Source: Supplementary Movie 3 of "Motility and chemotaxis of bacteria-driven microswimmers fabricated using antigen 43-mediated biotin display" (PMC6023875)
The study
The authors engineer Escherichia coli to display biotin on its surface through the outer-membrane protein antigen 43, so that the cells bind streptavidin-coated plastic (PMMA) particles. They study how these cell-particle assemblies ("bacteriabots") swim and follow chemical gradients.

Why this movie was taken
It belongs to a set comparing assemblies with different numbers and arrangements of cells and particles. This one has three bacteria and two particles, in a configuration the authors call aligned. Cells are wild-type (MG1655-derived) E. coli carrying the biotin-display construct and GFP (green); particles are red fluorescent, 2.2 µm in diameter according to the related figure. Single-panel, two-colour widefield fluorescence time-lapse in liquid. The printed clock runs from 0.0 to 9.1 s over 73 frames, about 0.13 s apart (the methods state 10 frames per second). Scale bar 4 µm. No chemical gradient is mentioned for this movie.

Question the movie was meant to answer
How, if at all, does an assembly of three bacteria and two particles move, and how do its path, speed and orientation change over time?

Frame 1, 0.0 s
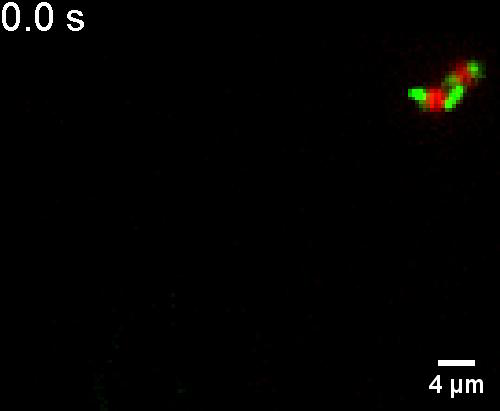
The system is a small swimmer in which living E. coli are the motors and plastic beads are the cargo. Each cell displays biotin on its outer membrane through antigen 43, and streptavidin on the beads holds it in place. In free E. coli, rotary motors driven by proton flow turn several helical flagella. Counterclockwise rotation bundles them and pushes the cell forward, while a switch to clockwise in one or more motors loosens the bundle and reorients the cell. Here the flagella are unlabelled, so their action must be inferred from how the GFP-filled bodies and beads move. The experiment asks whether three motors fixed at different angles add up to net propulsion, cancel, or turn the assembly through off-centre thrust.

The assembly is intact, a bent chain roughly 9–10 µm long. One bright cell caps an end, a bead follows, a second bright cell lies obliquely at the junction, and the second bead sits beyond it. Two dimmer GFP patches flank that second bead. The outer one caps the far end and is probably the third cell, slightly out of focus. The inner one lies next to the middle cell and could be part of a cell or a small extra body. The cells point in different directions, so their thrusts probably do not line up fully. One frame cannot show whether any motor is driving motion.

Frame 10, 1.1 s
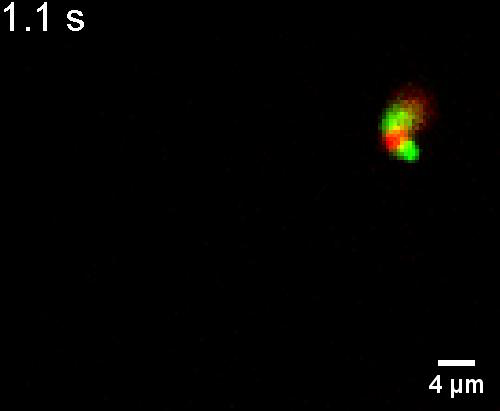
The assembly is swimming and rolling, so its motors deliver net thrust as well as torque. Its centre advances about 6 µm in 1.1 s, roughly end-cell first, while the chain swings from oblique toward upright. Brownian motion should move something this large less than 1 µm in that time, and flow alone would not readily explain the rolling.

The chain's bend flips side by 0.3 s, back by 0.8 s and again by 1.1 s, suggesting about one roll every 0.7–0.8 s. In free E. coli, the motors' reaction torque turns the body at around 20 Hz (PMC5604384); here the beads' and neighbours' drag probably slows it, with off-axis thrust adding to the turning. By 1.1 s the trailing bead has blurred, so the chain is also tilted in depth. No cell or bead visibly detaches.

The third cell is plain between 0.1 and 0.6 s, capping the far end. The inner dim patch juts from the far bead on the side away from the middle cell, and it changes sides when that cell does by 0.4–0.5 s. It is therefore probably a small extra GFP-filled body attached to the assembly.

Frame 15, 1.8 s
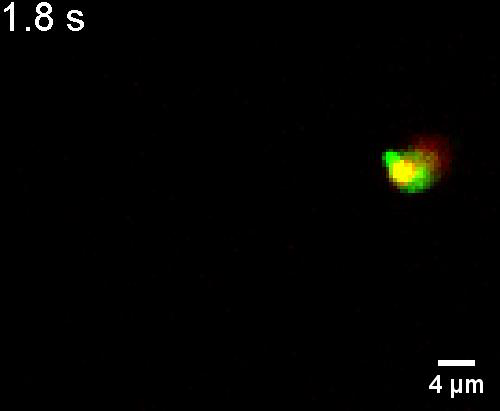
The assembly switches from swimming forward to mostly turning. Until 1.4 s it keeps advancing end-cell first, covering about 3 µm while the second cell crosses from one side of the chain to the other, roughly half a roll, which fits the earlier period. Then in-plane progress nearly stops, and by 1.8 s the end cell has swung about 120° around its bead. The far bead turns the same way, so the assembly rotates as a unit rather than one joint flexing.

The chain now looks shortened and cells overlap the near bead, so it is probably tipped in depth, with its roll seen more nearly end-on. Unbalanced thrust, or a motor switching to clockwise, could also turn it. Because the end cell and near bead stay sharp, swimming out of focus seems unlikely to explain all the slowing.

The third cell, clear at the far end earlier, has faded there together with its bead. This fits the far end tipping out of the focal plane and needs no detachment.

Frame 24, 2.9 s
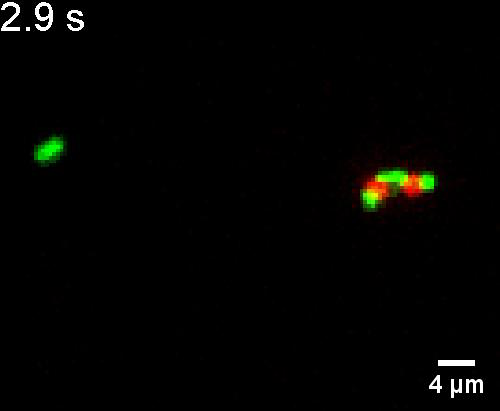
The assembly tips nearly end-on and then swings back into the plane, so its motors keep turning it while giving little lateral progress. At 2.2–2.3 s the cells and beads stack into one compact blob, with the beads only about 1 µm apart in projection. By 2.5 s the chain has reopened, and it swings about another 60° by 2.9 s. Its centre ends only about 3 µm from where it was at 1.8 s. Thrust was probably directed partly along the viewing axis while the chain was tipped; a clockwise motor switch could also have helped reorient it.

The reopened chain again alternates cell, bead, cell, bead, cell in an arch, so the biotin–streptavidin bonds survived the turning. The small extra GFP patch reappears beside one bead, inside the arch. The same patch marked the trailing bead before the tip, so the same end cell probably still points forward.

A separate GFP-filled E. coli swims through at roughly 25 µm/s, within the known range for free cells. The assembly's slower progress therefore probably reflects bead drag and misaligned thrust, rather than a medium that stops motors working.

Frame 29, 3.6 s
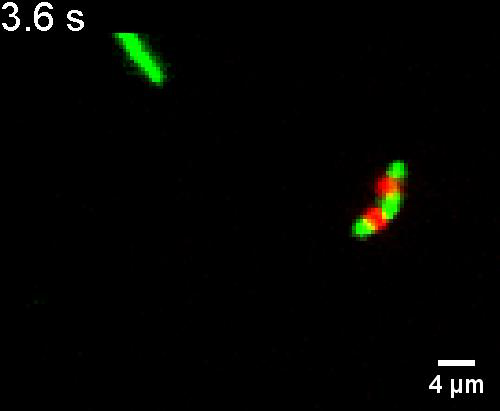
The assembly keeps swimming and rolling as one body, but its thrust now carries it largely broadside. The centre first drifts about 1–1.5 µm toward the open side of the arch, then from 3.2 s turns and moves another 2 µm or so, ending only about 2.5 µm from its start. The long axis meanwhile swings about 45°, mostly by 3.4 s.

The arch straightens at 3.4 s and bends the opposite way by 3.6 s, while one end cell blurs and resharpens. A rigid bent chain rolling about its length would do this, and the 3.6 s drift is again toward the concave side. The net force is probably fixed in the assembly's own frame, so rolling redirects it and curls the path; a flexing joint is possible but less likely.

The free cell swims out of the field, and a second free swimmer enters, at least 7 µm long, perhaps undivided or filamentous.

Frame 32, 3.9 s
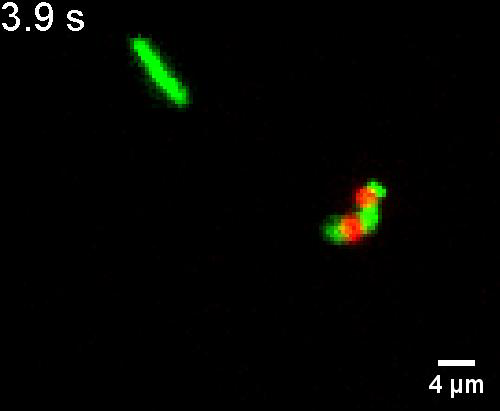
The assembly's thrust now carries it largely lengthwise, led by one end cell, instead of broadside. Its centre moves about 2.5–3 µm, with more than half of that after 3.8 s, while its long axis turns only about 15°. Some drift remains toward the concave side. Speeding up suggests that the cells' thrusts add more effectively or lie more in the plane; a change in one cell's motors is also possible.

The chain's bend deepens and its ends draw closer, and the leading cell blurs by 3.9 s. A rigid bent chain turning and tipping that end in depth explains this, although a flexing bead joint cannot be excluded. The bend has kept the same side since 3.6 s, so the 0.7–0.8 s roll estimated earlier is probably not a steady period.

The second free swimmer is about 9 µm long with no obvious constriction, favouring a filamentous cell that has delayed division. It advances lengthwise but slows after 3.7 s.

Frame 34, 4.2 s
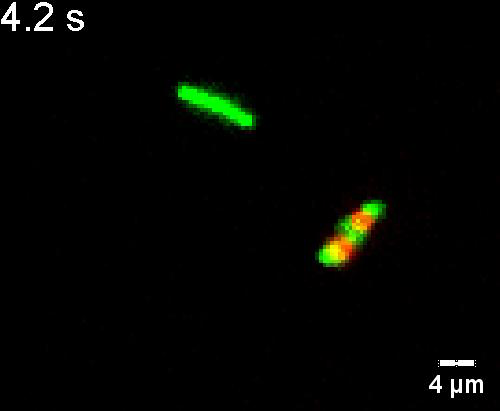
The assembly keeps its thrust but rolls about its own length, so its course shifts without its long axis turning much. The centre moves about 2–2.5 µm at a fairly even pace (roughly 9 µm/s), while the axis changes by only a few degrees. The middle cell crosses from the outer side of the bend to about the chain's midline, perhaps slightly beyond, and the arch straightens. The leading end cell blurs further at 4.1 s and is sharp again by 4.2 s, so that end has probably tipped back into the focal plane.

Progress starts mostly lengthwise and becomes more oblique as the bend disappears, which supports a net force fixed to the body and redirected by rolling. A flexing bead joint remains possible.

The filamentous cell turns about 25°, mostly by 4.1 s, and swims at about 28 µm/s. After its earlier slowing, this fits a brief clockwise motor episode followed by rebundling, though its flagella are unseen.

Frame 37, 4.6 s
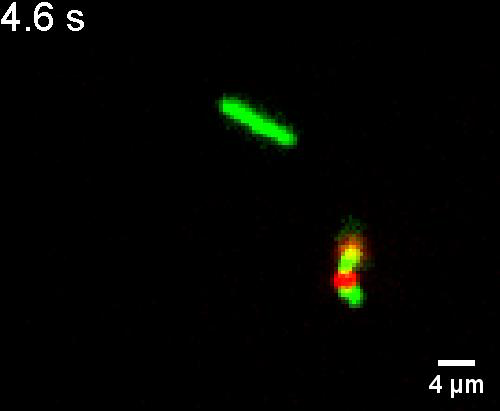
The assembly keeps its propulsion while its motors' torque rolls and turns it, so one end cell now leads. The pair of beads advances about 3 µm at a nearly steady 8 µm/s, curving slightly. By 4.3 s the arch has reopened: the middle cell lies on its outer side and the leading cell has swung across its bead, though the line between the beads has turned only a few degrees. Rolling of a rigid bent chain fits this better than turning in the plane. The bead line then turns about 25° more, mostly after 4.4 s. Meanwhile the trailing cell and its bead blur while the leading bead stays sharp, so the chain is also tipping in depth; a yielding bead joint remains possible.

The filamentous cell drops from about 20 to 5 µm/s around 4.4 s and partly recovers, while its heading wobbles by only about 10–15°. The assembly's even pace argues against a timing artefact; some of its many motors probably switched briefly.

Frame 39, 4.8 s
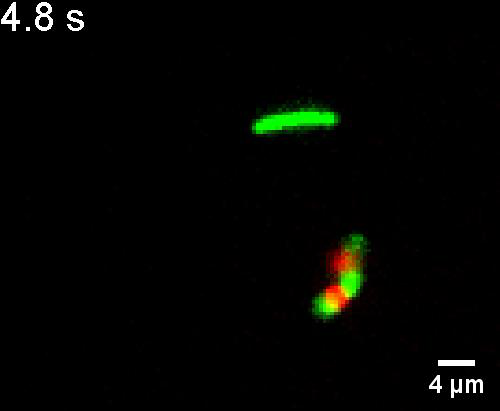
The assembly keeps swimming while motor torque rolls it. The bead pair advances about 2 µm, again near 8 µm/s, and the line between the beads ends within a few degrees of where it began. Around that line the leading cell crosses from one side of its bead to the other, while the middle cell moves about 1.5 µm out to the opposite side. Roughly a quarter-roll of a rigid body would do both, though a pivoting leading cell remains possible. The course veers toward the leading cell's new side, as expected if the roll redirects body-fixed thrust. The leading cell also blurs, so it has probably rolled out of the focal plane.

The filamentous cell speeds up from about 13 to 20 µm/s and its axis turns about 33°. Its slight curve flips side by 4.8 s, probably because a bent body is counter-rotating against its flagella. Its earlier heading wobble may therefore reflect rolling rather than motor switching; elastic flexing is less likely.

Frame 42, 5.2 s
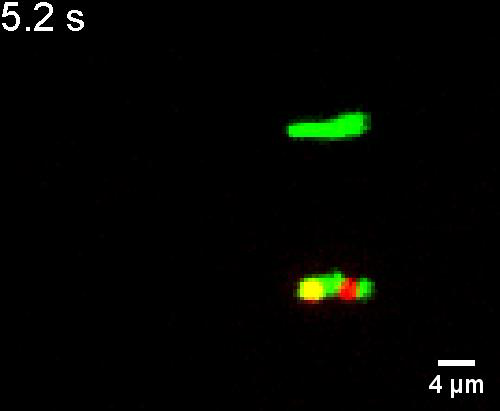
The assembly makes its sharpest in-plane turn since it reopened, with its course turning along with its body. The bead line swings about 75° in 0.4 s at a fairly steady rate. The motion begins with the leading end pointing along the original heading and finishes along the new one, much as expected if thrust is fixed in the assembly's frame and acts off-centre. The bead pair's midpoint shifts only about 1.5 µm, slower than before, so more of the motors' work goes into turning; a clockwise motor switch is also possible.

After 5.1 s the middle cell crosses the bead line and the leading cell moves from jutting sideways to overlapping its bead. Further rolling of a rigid body can explain both. The trailing cell and bead sharpen, so that end has returned to the focal plane.

The filamentous cell slows to about 10 µm/s, but its bend flips side at every frame, strengthening the case for a rolling, bent body; the roll is too fast to time here.

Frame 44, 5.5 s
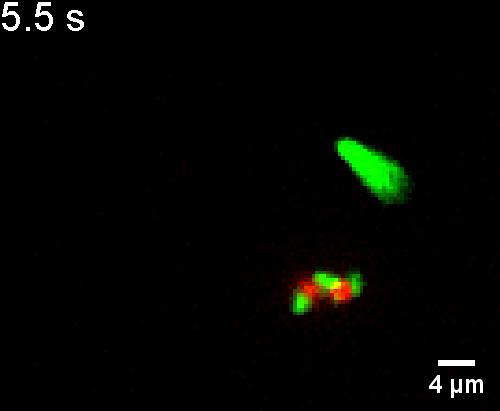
The assembly gains almost no ground while it keeps rolling, so its motors are still producing force and torque but little net in-plane progress. The bead pair's midpoint moves about 0.5 µm and then about 0.7 µm largely back, ending only about 0.5 µm from where it began. The line between the beads tilts about 20° by 5.3 s and then returns. The sharp in-plane turn has therefore ended. The leading cell emerges from over its bead and by 5.5 s juts to the side opposite the middle cell, as it did at 4.8 s; the trailing cell shifts to the middle cell's side. The return of an earlier arrangement favours a rolling rigid body over loose joints. The three thrusts probably cancel or point partly in depth; a motor switch is also possible.

The filamentous cell turns about 40° by 5.3 s, then holds its heading and accelerates from about 20 to 30 µm/s. That suggests a brief motor switch and rebundling, although precession of a bent body could contribute. Its broad, blurred front is probably tipping out of focus.

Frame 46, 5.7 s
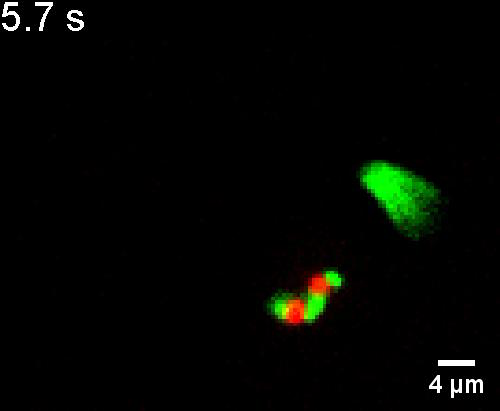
The assembly resumes swimming as its motors' torque both turns and rolls it. The bead pair's midpoint advances about 2–2.5 µm, near the earlier 8–9 µm/s, with the leading cell in front again. The pause at 5.5 s was therefore temporary, and the motors probably kept working through it with their thrust cancelled or directed in depth. The bead line swings about 45° by 5.6 s and only about 10° more by 5.7 s.

Meanwhile the middle cell crosses that line, passing through a nearly straight chain to a clear bend on the other side. The leading cell switches to the opposite side too, and the trailing cell stays with the middle one, giving roughly a mirror image of 5.5 s. Half a roll of a rigid body does exactly this; loose joints would have to flip together. The course again veers toward the leading cell's new side, supporting body-fixed thrust.

The filamentous cell slows in-plane to about 15–18 µm/s while its front fans into a dimmer blur, so it is probably swimming obliquely out of the focal plane.

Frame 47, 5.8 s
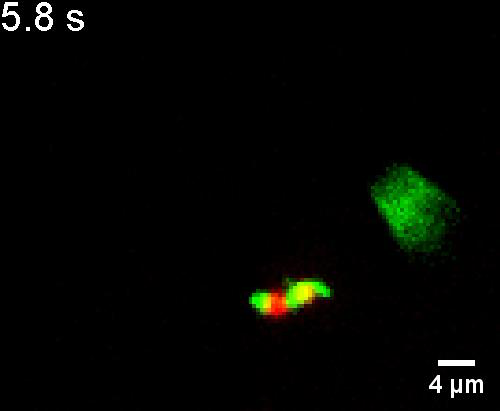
The assembly swims faster and nearly lengthwise, led by the same end cell, while motor torque keeps rolling and turning it. The bead pair's midpoint moves about 1.8 µm in one frame, roughly 14 µm/s against the earlier 8–9, so the cells' thrusts probably add better or lie more in the plane. A motor change is also possible, and one frame cannot show whether the higher speed lasts.

The bead line turns about 27°. The middle cell moves from its outer position onto that line, and the trailing cell overlaps its bead, nearly straightening the chain. About a quarter-roll of a rigid body would do this, continuing the half-roll at 5.7 s. The leading cell sharpens as it returns to focus, but the beads appear about 0.7 µm closer, so some depth tilt or a slightly yielding joint remains possible.

The filamentous cell still advances at about 17 µm/s as its whole body dims and blurs, supporting oblique swimming out of focus.

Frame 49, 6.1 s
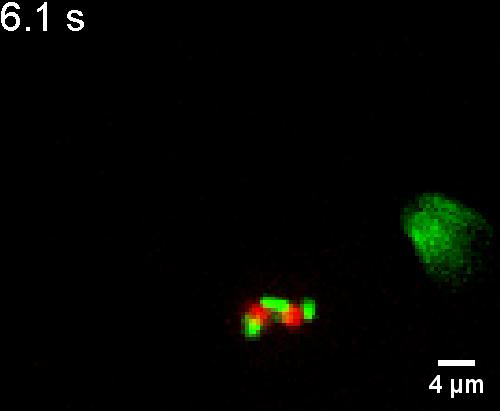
The assembly keeps swimming, but its course bends from nearly lengthwise to largely broadside as motor torque rolls it. The bead pair's midpoint advances only about 0.8 µm by 6.0 s, then about 1.7 µm by 6.1 s, so the 14 µm/s at 5.8 s was not sustained; the average is near the usual 9 µm/s.

The middle cell rises off the bead line to form an arch again, the trailing cell emerges beyond its bead, and the beads regain their separation of about 3.9 µm. The shorter spacing at 5.8 s was therefore probably tilt in depth. The bead line turns about 30°, nearly all by 6.0 s, yet the leading cell swings the opposite way around its bead. Turning in the plane alone cannot do that; a rolling rigid body can, although a pivoting leading cell remains possible. The course follows the leading cell toward the arch's open side, again fitting body-fixed thrust.

The filamentous cell swims on at about 15–20 µm/s, still blurred.

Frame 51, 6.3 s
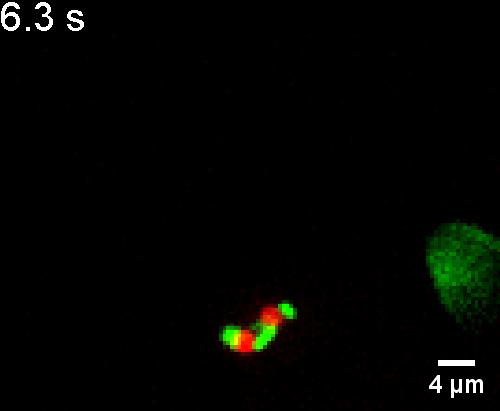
The motors roll the assembly through about half a turn, and the direction of its thrust swings with it. The middle cell passes from the outer side of one arch, through a nearly straight chain at 6.2 s, to a similar distance on the other side. Both end cells switch sides too, giving an approximate mirror image. The bead line turns about 50° in the plane, yet the leading cell swings about 90° the other way around its bead, so rolling of a rigid body again fits better than loose joints. A half-roll in about 0.25 s is faster than the first estimate of one roll per 0.7–0.8 s.

The beads' midpoint moves about 1.5 µm broadside, then another 1.5 µm on a course turned about 80°, each time roughly where the leading cell points. That cell may therefore contribute much of the net thrust, though its flagella are unseen.

A dim GFP patch stays inside the bend through the flip, so it probably belongs to the assembly; its identity is unclear. The blurred filamentous cell is leaving the field at about 16 µm/s.

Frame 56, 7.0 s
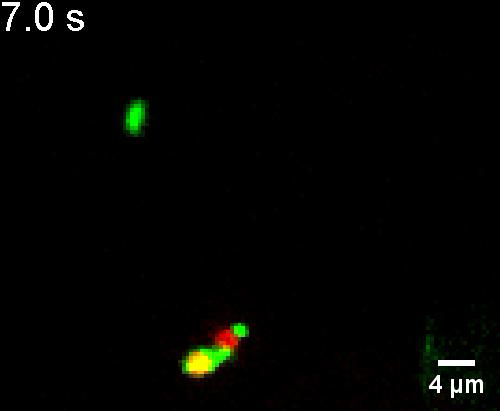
The assembly's motors carry it through nearly one full roll while it keeps swimming. The middle cell passes from one side of the bead line to the opposite side by 6.7 s, then returns to slightly beyond the line by 7.0 s. Together with the earlier flips, this suggests a roll roughly every 0.6–0.7 s, close to the first estimate; back-and-forth rocking is less likely but possible. The bead line swings about 45° and back, while bead spacing stays near 4 µm, favouring a rigid body.

The beads' midpoint advances about 5.5 µm, averaging 8 µm/s, and its course bends toward the leading cell's side around 6.7–6.9 s before swinging back. Such a wavy path fits body-fixed thrust rolling around. By 7.0 s that cell overlaps its bead.

The dim GFP patch swaps sides opposite the middle cell, so it is attached, perhaps a small or defocused extra cell.

A normal-length free cell enters at about 27 µm/s, over three times faster. The filamentous cell is fading mainly in depth, rather than simply leaving the field.

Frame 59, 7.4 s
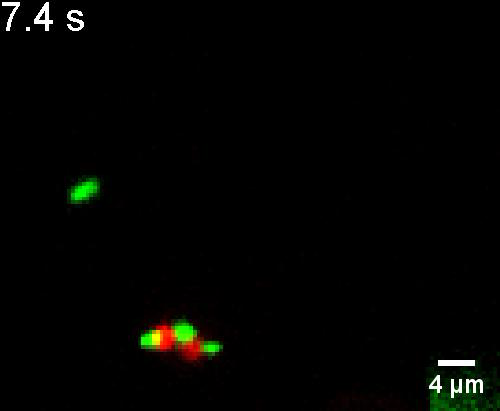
The motors carry the assembly about 3.5–4 µm (roughly 10 µm/s) on a fairly straight course while they roll and turn its body. The bead line barely turns by 7.1 s, then swings about 60° by 7.4 s, so motion that began oblique becomes nearly lengthwise. The leading cell points roughly along this course once it emerges from over its bead, supporting its large share of thrust.

Between 7.1 and 7.4 s the middle cell crosses the bead line, overlapping the trailing bead on the way, and the leading cell switches to the opposite side. Another half-roll of a rigid body fits, in about 0.25 s, so the roll period varies. Bead spacing shrinks to about 3 µm and the trailing bead blurs, probably from depth tilt, though joint yielding remains possible.

Diffuse GFP at 7.1 s is probably the defocused leading cell. At 7.2 s, however, a small sharp stub stands on the trailing bead, where the dim patch sat before. It is therefore probably a real extra body attached there, and by 7.4 s the roll has hidden it again.

The free cell holds about 25 µm/s on a gently curving path while its body wobbles, probably counter-rotating against an off-axis flagellar bundle.

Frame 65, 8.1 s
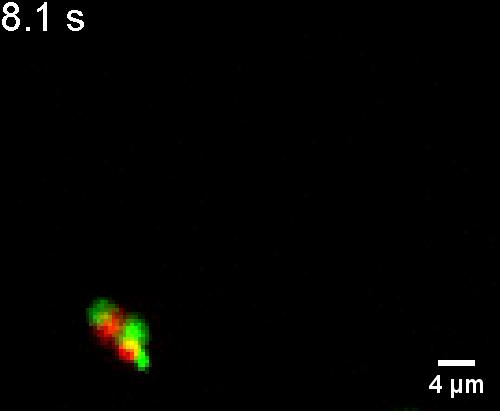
The assembly swims on while its motors' torque tips the front deep out of the focal plane and brings it partly back, so its body wobbles instead of only rolling about its length. The leading end swings about 65° one way by 7.7 s, then some 95° back by 8.1 s. Around 7.9 s the beads appear only about 2 µm apart, and the leading bead blurs while the trailing one stays comparatively sharp. A rigid body whose long axis sweeps a cone would do this, although a motor switch could also have reversed the turn.

The course curves with the leading end, again fitting body-fixed thrust. In-plane speed falls from about 14 to 7–8 µm/s, probably partly because thrust points into depth. The middle cell crosses the bead line and returns, about one roll in 0.65 s. The cell–bead order is unchanged, so the biotin–streptavidin links hold. Before the tip, at 7.5 s, the small extra GFP patch shows again inside the arch near the trailing bead.

The free cell keeps swimming at about 25 µm/s until it reaches the field's edge at 7.6 s and leaves.

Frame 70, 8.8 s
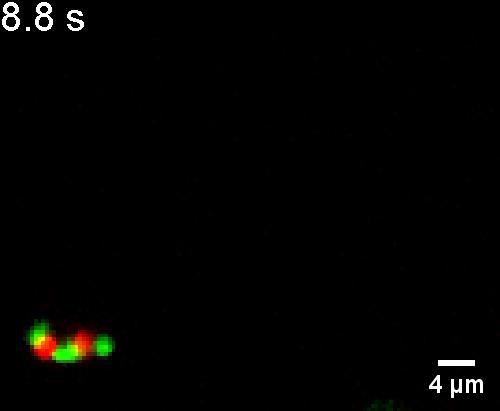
The motors bring the assembly's front back into focus and carry it into faster, nearly lengthwise swimming. Between 8.1 and 8.4 s the leading cell sharpens while the trailing cell blurs, so the body has probably tipped the other way in depth, continuing its wobble. From 8.3 s the bead line swings about 50° to within roughly 10° of the course. The bead pair's midpoint speeds up from about 4 µm/s to a peak near 18 µm/s at 8.6 s, then about 12 µm/s, covering about 6 µm in all. Better in-plane alignment of body-fixed thrust, with less drag when moving lengthwise, would explain this; a motor change is also possible.

The arch holds its side until 8.5 s, straightens at 8.6 s and is reversed by 8.8 s, while the leading cell switches to the opposite side. A rigid body rolling half a turn in about 0.25 s fits. The pause before it again shows uneven rolling, perhaps partly hidden by tilt. The cell–bead order still holds.

Faint GFP at the field's edge is probably a defocused free cell.

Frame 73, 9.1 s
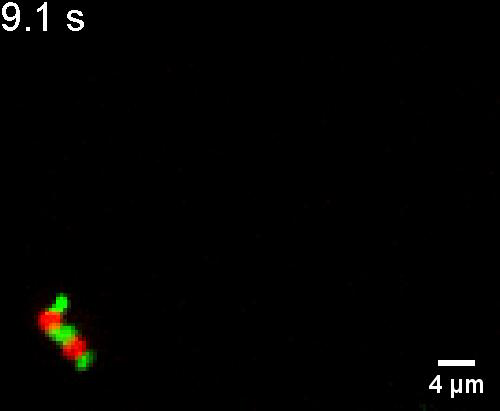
The assembly stops its fast lengthwise run and pivots, so its motors now produce more turning than travel. The bead line swings about 50° between 8.8 and 9.0 s, then holds, while the pair's midpoint ends only about 1 µm from its start and in-plane speed falls to about 4–6 µm/s. The leading cell turns with the bead line, keeping an apparent angle of 70–75° after 8.9 s, which fits off-centre thrust turning a rigid body. The course then swings toward where that cell points.

The middle cell moves onto the bead line as the leading cell emerges from over its bead, so some roll continues, far more slowly than the recent half-turn in 0.25 s. Bead spacing stays near 4 µm and the chain is sharp, so depth tilt explains this slowing poorly; opposing thrusts or a clockwise motor switch are likelier.

Over 9.1 s, three fixed cells neither cancel nor swim straight: they drive an irregular, rolling, curving path averaging about 8 µm/s, while the biotin–streptavidin links hold.

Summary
Three E. coli, bound through antigen 43–displayed biotin to two streptavidin-coated beads, form a bent swimmer in the order cell, bead, cell, bead, cell. A small, dim extra GFP body also sits on the trailing bead. The cells' flagella are unseen, but they evidently supply thrust and torque: the assembly swims and rolls from the start, then tips nearly end-on at 2.2–2.3 s with little lateral progress. It reopens and travels partly broadside (3.6 s), then more lengthwise (3.9 s). It turns about 75° in the plane by 5.2 s, gains almost no ground until 5.5 s and resumes by 5.7 s. The arch flips by 6.3 s in about a quarter-second. The body wobbles in depth at 7.4–8.1 s, speeds up to a peak near 18 µm/s at 8.6 s, then slows and pivots. A rigid body carrying off-axis thrust explains most of this: the two end cells and the middle cell swap sides together, and rolling redirects the push and curls the path. In related bead swimmers driven by attached bacteria, near-constant force and torque that are not collinear give helical paths, broken by sudden reorientations (PMC5604384). Slightly flexible joints remain possible. No cell or bead visibly detaches, so the links withstand the motors' forces.

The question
The assembly moves by active swimming. It travels about 50 µm net in 9.1 s (about 5.4 µm/s), along a curving path of about 70 µm covered at about 8 µm/s on average. Speed is lowest, about 1–4 µm/s, while it is tipped in depth near 1.6–2.0 s, and peaks near 18 µm/s at 8.6 s. The body rolls about once per 0.7–1.2 s, unevenly, and alternates between lengthwise and broadside travel. Frames at 0.0, 3.9, 5.5, 6.3 and 9.1 s show its progress and changing orientation. In the companion movies, one cell on one bead swims at about 18 µm/s and two aligned cells on one bead at about 9 µm/s. Three non-aligned cells on one bead move at about 6 µm/s but get only about 5 µm in 5.4 s. In these single examples, an aligned arrangement therefore preserves net travel, although more cells do not give more speed. The movie answers clearly that the assembly moves, and how its in-plane path changes. It answers only partly why: depth motion and flagella are hidden, and one assembly cannot show what is typical.

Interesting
First, the assembly loses net progress near 5.5 s and pivots at 9.0 s. One cell's motors may have switched clockwise, or rolling may have brought the thrusts into opposition. Confidence is low, although little depth tilt at 9.0 s makes tilt alone unlikely. Assemblies of non-tumbling ΔcheY cells with labelled flagella would test this.

Second, three cells drive the assembly at about a third of a free cell's 25 µm/s. The slowness is clear. Because a single cell carries one bead at about 18 µm/s, drag from one bead is not enough, so the second bead, the passive drag of extra cells and misaligned thrust probably all contribute. The leading cell may do most of the work: the course lies closer to its direction (typically within about 20°) than to the bead line (about 40°), and the cell also goes ahead of its bead in the one-cell assembly (moderate confidence; a body-fixed net force could mimic this). Three-dimensional tracking, combined with laser-disabling individual cells, could measure each contribution.

Third, the small extra GFP body stays on the trailing bead, on the side away from the middle cell, through many rolls. Its attachment is fairly certain; whether it is a small cell, a minicell or a fragment, and whether it pushes, is unknown. Higher-resolution imaging with a flagellar label would tell.

Fourth, a free cell about 9 µm long swims at roughly 7–28 µm/s. Its length probably reflects delayed division, but the cause is unknown; even longer cells appear in the companion movie of an elongated bacterium on a bead. Comparing cell lengths and division markers with and without the construct would test whether surface display contributes.

